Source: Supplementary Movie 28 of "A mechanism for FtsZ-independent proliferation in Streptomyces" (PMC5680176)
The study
The authors compare wild-type Streptomyces venezuelae, a bacterium that grows as branching hyphae from the tips, with a mutant lacking the cell division gene ftsZ. They damage the mycelium mechanically or with lysozyme, an enzyme that cuts the peptidoglycan cell wall, and film what follows.

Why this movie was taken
The text cites it as a further wild-type example in the lysozyme pulsing experiments; its own description was not available, so details come from the methods and companion movies. Cells, loaded as spores, grow in TSB medium in a CellASIC ONIX microfluidic chamber at about 32 °C. Four lysozyme pulses are given (two at 10, then two at 100 µg/ml; 20 min at 10 psi), with lysozyme-free medium between them. Pulse times are not marked. Single greyscale transmitted-light panel, probably phase contrast, with no fluorescent marker; in this type of imaging intact hyphae look dark and lysed ones pale. Frames are probably 5 min apart (85 frames); no clock or scale bar is visible in the frames seen.

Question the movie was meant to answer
How do wild-type hyphae respond to lysozyme pulses, and where in the mycelium do any changes occur?

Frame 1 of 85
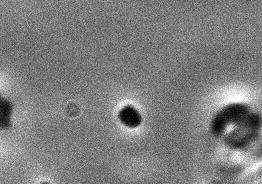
The system at this point is most likely a single Streptomyces venezuelae spore that has not yet put out a germ tube: the cell in the middle is compact, slightly oval and uniformly dark, as expected of dense, intact cytoplasm inside a closed wall. Whether it is still dormant or already rehydrating cannot be told from one frame. The ring-shaped object and the dark body at the field's edge are probably two support posts of the growth chamber, because they are spaced like the posts in the study's companion movies; the faint pale disc could be debris or an empty spore.

In rich medium, such a spore normally swells and extends germ tubes. In Streptomyces, DivIVA-based complexes direct new peptidoglycan to hyphal tips, while older lateral wall stays largely inert and new branches set up new tips. Vegetative hyphae are long, multigenomic compartments separated by occasional cross-walls that need FtsZ but do not split the cells apart.

Lysozyme cuts the peptidoglycan that holds turgor, so a breach should empty cytoplasm and turn a dark hypha pale. The experiment asks where that happens in wild type, and whether cross-walls confine the loss to one compartment, leaving neighbours alive to regrow. No hypha exists here yet to test this.

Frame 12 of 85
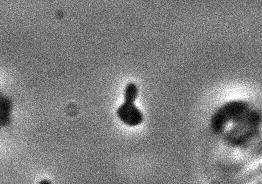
The spore has germinated: it has broken its symmetry and committed growth to one site, so it was viable and already close to outgrowth at the start. Over roughly 55 minutes (if frames are 5 min apart) one side first comes to a point, then a narrow germ tube pushes out and lengthens at a fairly steady pace, while the spore body enlarges only slightly. Growth is therefore concentrated in the tube, as expected if DivIVA has gathered at the outgrowth site and recruited wall synthesis there, with turgor stretching the new wall outward; neither is visible here.

The tube's apex is slightly wider than its neck, perhaps because the exit through the rigid spore wall is tight or because the new tip has not yet settled to a constant diameter.

Spore and tube both stay dark, so there is no sign of lysis. The ring-shaped object has not grown, as expected of a chamber post.

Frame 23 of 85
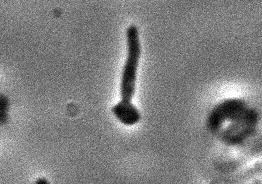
The germ tube has become a young vegetative hypha whose elongation is speeding up. It lengthens nearly fourfold in about 55 minutes, and its tip advances nearly twice as fast per frame by the end. Its diameter hardly changes, as expected of wall growth confined to the apex. The acceleration probably reflects more cytoplasm supplying wall precursors, or a maturing tip-growth complex; neither can be seen.

The neck stays narrow while the shaft beyond it keeps a steady, wider diameter, which favours a tight exit through the spore wall over an unsettled tip.

Over the last 15 minutes the growing tip turns, giving the nearly straight hypha a gentle S-shape. Wall behind the turn keeps almost the same shape, apart from a very slight tilt, so the curve was laid down by an apex changing direction rather than by bending of finished wall. What made the tip turn is not visible.

The spore's side corner looks sharper, perhaps a second outgrowth site, but no second tube or branch has emerged. Cytoplasm remains dark throughout: no lysis, and no sign yet of a lysozyme effect.

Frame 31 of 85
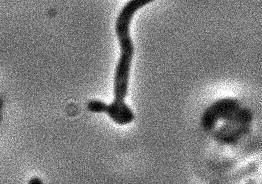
The spore has opened a second growth site: the corner that had sharpened earlier now puts out its own germ tube, roughly at right angles to the first. It starts as a fine point, then lengthens and fills out into a rounded, thicker apex, mostly in the second half of the interval. Its narrow neck repeats the first tube's form, strengthening the idea of a tight exit through the spore wall. A new DivIVA focus has probably established this second pole, fed by cytoplasm shared through the spore.

The older hypha keeps elongating, and its tip swings round sharply before growing out of view. The existing bend stays at a nearly constant distance from the spore, so the older shaft is not stretching. This is direct support for apical wall growth, with the new curve laid down by a turning tip. What steers it is unknown.

All visible cytoplasm remains dark, so there is still no lysis, and no cross-wall can be resolved.

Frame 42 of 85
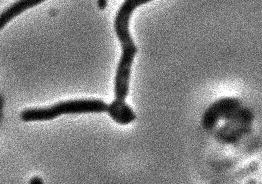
The spore's second germ tube has matured into a hypha, so the two outgrowths now act as independent growth poles. This tube lengthens about fourfold, its tip advancing roughly twice as fast per frame by the end, much as the first accelerated. Its apex turns late in the interval and then partly straightens its course, leaving a shallow bend in the new wall.

The older hypha is probably preparing to branch: the convex side of its fixed bend sharpens into a small persistent point, most clearly in the second half. In S. coelicolor, most new branches come from DivIVA clusters that split off a growing tip and stay behind on the wall, and branches favour the outer side of bends (PMC3297577). A cluster left here when the tip turned would fit, but the protein is unseen and no branch has emerged. The spore's free corner also looks sharper, possibly a third outgrowth site.

Another hyphal tip grows rapidly through the neighbouring space, and a second dark one appears nearby; whether they belong to this mycelium is unknown. All hyphae remain dark and tips keep growing, so no lysozyme damage is evident.

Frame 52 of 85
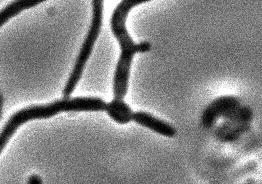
The mycelium is multiplying its growth poles, and both sites suspected earlier prove real. The spore's free corner puts out a third germ tube, which starts as a fine point, rounds up beyond a narrow neck, then lengthens faster. The point on the older hypha's bend grows into a lateral branch. That branch begins on the convex side, well behind the tip, as expected if a DivIVA cluster was left there when the tip turned and has since grown large enough to start a pole, though the protein remains unseen. It is thinner and slower than the new germ tube, perhaps because its tip is still small and recruiting wall-synthesis machinery.

The second hypha turns and grows out of view while its earlier bend stays put, again indicating apical extension. A neighbouring thin hypha advances steadily until its tip meets this one. The tip looks fainter there, possibly passing above or below; nothing shows fusion.

The older hypha's basal shaft remains somewhat paler and mottled, as before, but keeps its contents. No lysis or growth arrest reveals a lysozyme effect.

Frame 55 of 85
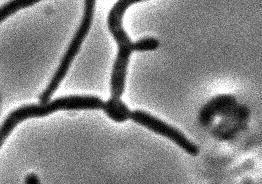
The contact between the neighbouring hypha and the spore's second hypha now looks mechanical, with no sign of fusion. Over about 15 minutes, the neighbour's tip slides along the second hypha, away from the spore, while its shaft swings the same way. Continued tip growth against an obstacle, driven by turgor, probably deflects the apex sideways, although flow or growth outside the view could also shift the shaft. The tip remains faint, so it may lie slightly above or below.

The third germ tube lengthens by about two-thirds at a fairly steady pace, and its tip turns slightly. The lateral branch extends more slowly but swells to a rounded, thicker apex beyond a narrow base. Because this branch has no spore wall to squeeze through, a tight exit need not explain the narrow germ-tube necks; new tips may simply start thin and widen as wall synthesis builds up.

All hyphae stay dark and the free tips keep growing, so no lysozyme damage is visible.

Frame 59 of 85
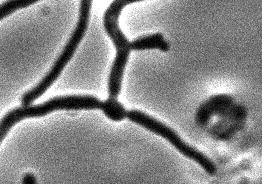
The compartment around the spore is beginning to fail. The third germ tube extends by about a third, steadily at first, then stops advancing in the last step; in that same step the older hypha's base becomes about a tenth narrower, and darker, and the tube thins slightly. The second hypha and the older hypha beyond its branch keep their width, so a change of focus or a turgor shift across the whole field is unlikely. Spore, base and tube are probably losing turgor together, as early lysozyme damage would cause, though one step is short evidence and no pulse is marked.

The lateral branch's growth pole is also unsettled: its advance slows, its apex broadens and flattens, then becomes two-cornered, and a short narrow lobe pushes out obliquely from one corner. The tip may be turning sharply, or its DivIVA complex may be splitting. Tip clusters split routinely in undamaged S. coelicolor hyphae (PMC3297577), so this need not be injury; in other Streptomyces work blocked wall synthesis also disturbs tip complexes, so a lysozyme effect remains possible.

The neighbouring hypha keeps sliding along the second hypha, its shaft bowing and its tip now dark and distinct. This strengthens the case for a growing tip deflected by an obstacle, without fusion. No hypha turns pale, so no wall has visibly failed.

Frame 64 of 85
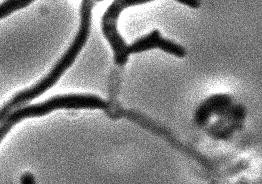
One compartment of the mycelium shrinks and then lyses, and its neighbours survive. The third germ tube never resumes growth and shortens slightly, and the older hypha's base narrows until it is about a quarter thinner than before the arrest, while still dark; the second hypha and the older hypha beyond the branch keep their width. This compartment therefore loses turgor first and contents afterwards. Tube and base then pale together, followed closely by the spore, leaving a faint ghost within about 15 minutes. The likely cause is lysozyme opening the wall, but neither the breach nor the pulse is visible; the gradual fading suggests leakage rather than an instant burst.

The loss stops abruptly just spore-side of the lateral branch and at the second hypha's neck. Because the shrinkage was confined to this stretch before any paling, barriers were probably already closed at both places. Cross-walls are the likeliest, since S. venezuelae lacking them lyses often (PMC8748795), but they are not resolved here, and membrane partitions without detectable wall also exist in S. coelicolor (PMC4990651).

The lateral branch, right beside the dead stretch, elongates steadily from its oblique lobe, while its old corner persists as a small raised point. Its pole has therefore been re-established off-centre; whether lysozyme caused that remains open. The neighbouring hypha also keeps advancing.

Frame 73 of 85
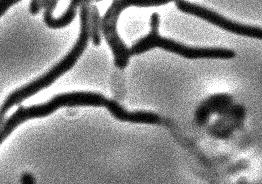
The surviving second hypha is rebuilding growth from its sealed end, turning what was probably a cross-wall into a new pole. About 10 to 15 minutes after the compartment emptied, a dark outgrowth begins to cross the dead spore, then advances into the line of the third germ tube's ghost, roughly doubling its pace late in the interval. The ghost stays attached ahead of the tip and is bent aside with it, which fits either growth inside the empty wall or a tip pushing it. Steady advance and bending favour new wall synthesis over cytoplasm simply refilling the ghost. DivIVA has probably assembled at the sealed end, reversing its polarity; the protein is unseen.

The older hypha's sealed stump holds its contents but barely extends, so survival beside a dead compartment does not guarantee equally prompt regrowth.

The lateral branch's old corner sprouts a short branch while the main tip elongates, so one apex has become two working poles, supporting a split tip complex. Other tips also advance nearby, while a gap opens between the neighbour and second hypha, further evidence against fusion.

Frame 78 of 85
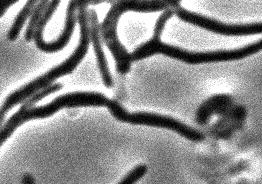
The mycelium keeps recovering: several growth poles work at once, and no further compartment pales, so the visible survivors keep their walls and turgor. The second hypha's regrown tip advances steadily, reaches the ring-shaped object and turns along its edge, as a turgor-driven tip deflected by an obstacle would. The third germ tube's ghost shortens ahead of the tip and then largely drops out of view in a single step; the tip may have broken out of the empty wall, or simply pushed it aside, and the movie does not separate the two.

The second hypha also sprouts a lateral branch from a small corner. Its tip meets the neighbour, then grows back along it toward the dead spore, faster late in the interval. The lateral branch's short offshoot lengthens until it overlaps a nearby hypha; nothing shows fusion.

The older hypha's stump shifts together with its branch, again with little extension. Its compartment probably invests in branch tips rather than its sealed end, so recovery here combines sealed-end regrowth with ordinary branching.

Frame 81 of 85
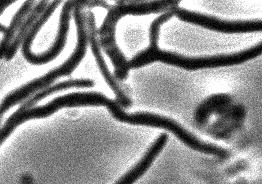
The surviving mycelium is past the injury phase: its tips are extending and filling the space left around the dead compartment. No hypha pales or arrests. The second hypha's regrown tip slides past the ring-shaped object and keeps advancing, so the pole formed at the former cross-wall now behaves like an established apex. The hypha's lateral branch elongates steadily and separates from the neighbour along its distal part, confirming there was no fusion.

A thin hypha crosses the older hypha's ghost, meets the regrown section near the dead spore and bends along it. Another hypha advances steadily almost to the same filament, still undeflected.

Crowding is now reshaping older wall. The lateral branch's offshoot lengthens and bows while its far end stays against a hypha, and its parent shifts toward the spore, probably pushed by turgor-driven growth. A nearby hyphal loop bulges outward, perhaps buckling similarly. The sealed stump moves with its branch but still does not lengthen, so its displacement is passive.

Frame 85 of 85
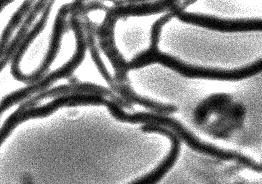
The mycelium ends the movie in vigorous regrowth, with no further lysis. The pole rebuilt at the second hypha's former cross-wall extends steadily out of view. The hypha approaching it touches, bends, then grows back along it toward the dead spore while its shaft bows outward, so contact redirects this tip without stopping it. The thin hypha crossing the ghost likewise slides along the regrown section, then veers away, and the second hypha's branch is now closing back onto its parent near the spore.

The older hypha's stump, which I had called non-growing, may now be extending: in the last two steps a narrower, greyer process bridges the ghost toward the thin hypha, though overlap could mimic this. The neighbouring hypha's side also shows a small, probable new branch.

Elsewhere crowded hyphae keep bowing under probable growth pressure. Overall, damage stayed within one compartment, apparently because cross-walls sealed it, and intact neighbours repopulated the space.

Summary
*Streptomyces* grows by inserting new wall at its hyphal tips, and it multiplies its growth by setting up new tips. Times assume 5 min per frame. A single spore germinated within the first 55 min. It opened a second outgrowth by about 150 min (frame 31) and a third by about 255 min, when a lateral branch also arose on the older hypha's bend. Bends laid down by turning tips then stayed fixed in older wall, showing that extension was apical.

At about 290 min (frame 59) the third germ tube stopped, the older hypha's base began to narrow, and the lateral branch's tip became misshapen. The base lost about a quarter of its width by frame 62 while still largely dark, and neighbouring segments kept theirs. By about 315 min (frame 64) the third tube, the spore and the older hypha's base had emptied to a ghost, while adjoining segments kept their contents, presumably behind cross-walls. Regrowth from the second hypha's sealed end began about 10 to 15 min later and had crossed the dead spore by about 360 min (frame 73). From then to 420 min (frame 85) this new tip, existing tips and new branches refilled the space, with no further visible lysis.

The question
The movie answers it partly. Wild-type hyphae lost one compartment, centred on the spore and including a young growing tube. Turgor fell first and contents followed, and both losses ended at the second hypha's neck and just spore-side of the older hypha's branch (compare frames 58, 62, 64 and 73). Because shrinkage was already confined, the barriers probably existed before lysis rather than forming as reseals. Recovery occurred at a sealed boundary, where the second hypha regrew through the dead spore (frames 66–85), and at surviving tips and branches. Companion Movie 29, also started from a spore, shows a similar sequence: one internal segment thins, pales between dark neighbours and is regrown from a sealed end. This supports cross-walls limiting damage, with sealed ends serving as regrowth sites. However, cross-walls were never resolved, membrane partitions without detectable wall are known in *S. coelicolor* (PMC4990651), pulses are unmarked, and there is no untreated or *ftsZ* comparison in this movie, so lysozyme as the cause and cross-walls as the barrier are inferred. Only one lysis event was clear.

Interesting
First, the lateral branch's tip slowed and became two-cornered just as the neighbouring compartment began to shrink (frames 58–59), and both corners later grew (frame 73). Sublethal wall damage may have split its tip complex, but such complexes also split during normal growth (PMC3297577), so the timing could be chance. The two resulting tips are certain, the cause is not; DivIVA-fluorescent hyphae with marked pulses and mock pulses would test this.

Second, the two survivors flanking the ghost recovered unequally. The second hypha regrew within about 15 min, whereas the older stump barely extended until a possible late outgrowth (frame 85). Existing branch tips may compete for DivIVA or precursors, although in Movie 29 a sealed end regrew despite an active branch nearby. The delay is clear, the explanation a guess; tracking DivIVA and nascent wall (fluorescent D-amino acids) at many boundaries, with and without nearby branches, would test it.

Third, the regrown tip may have entered the dead tube before breaking out of it or displacing it (frames 70–76). A ghost could guide regrowth, or simply be pushed aside. I have low confidence in guidance; labelling old wall before lysis and new wall afterwards, with three-dimensional imaging, would separate these.

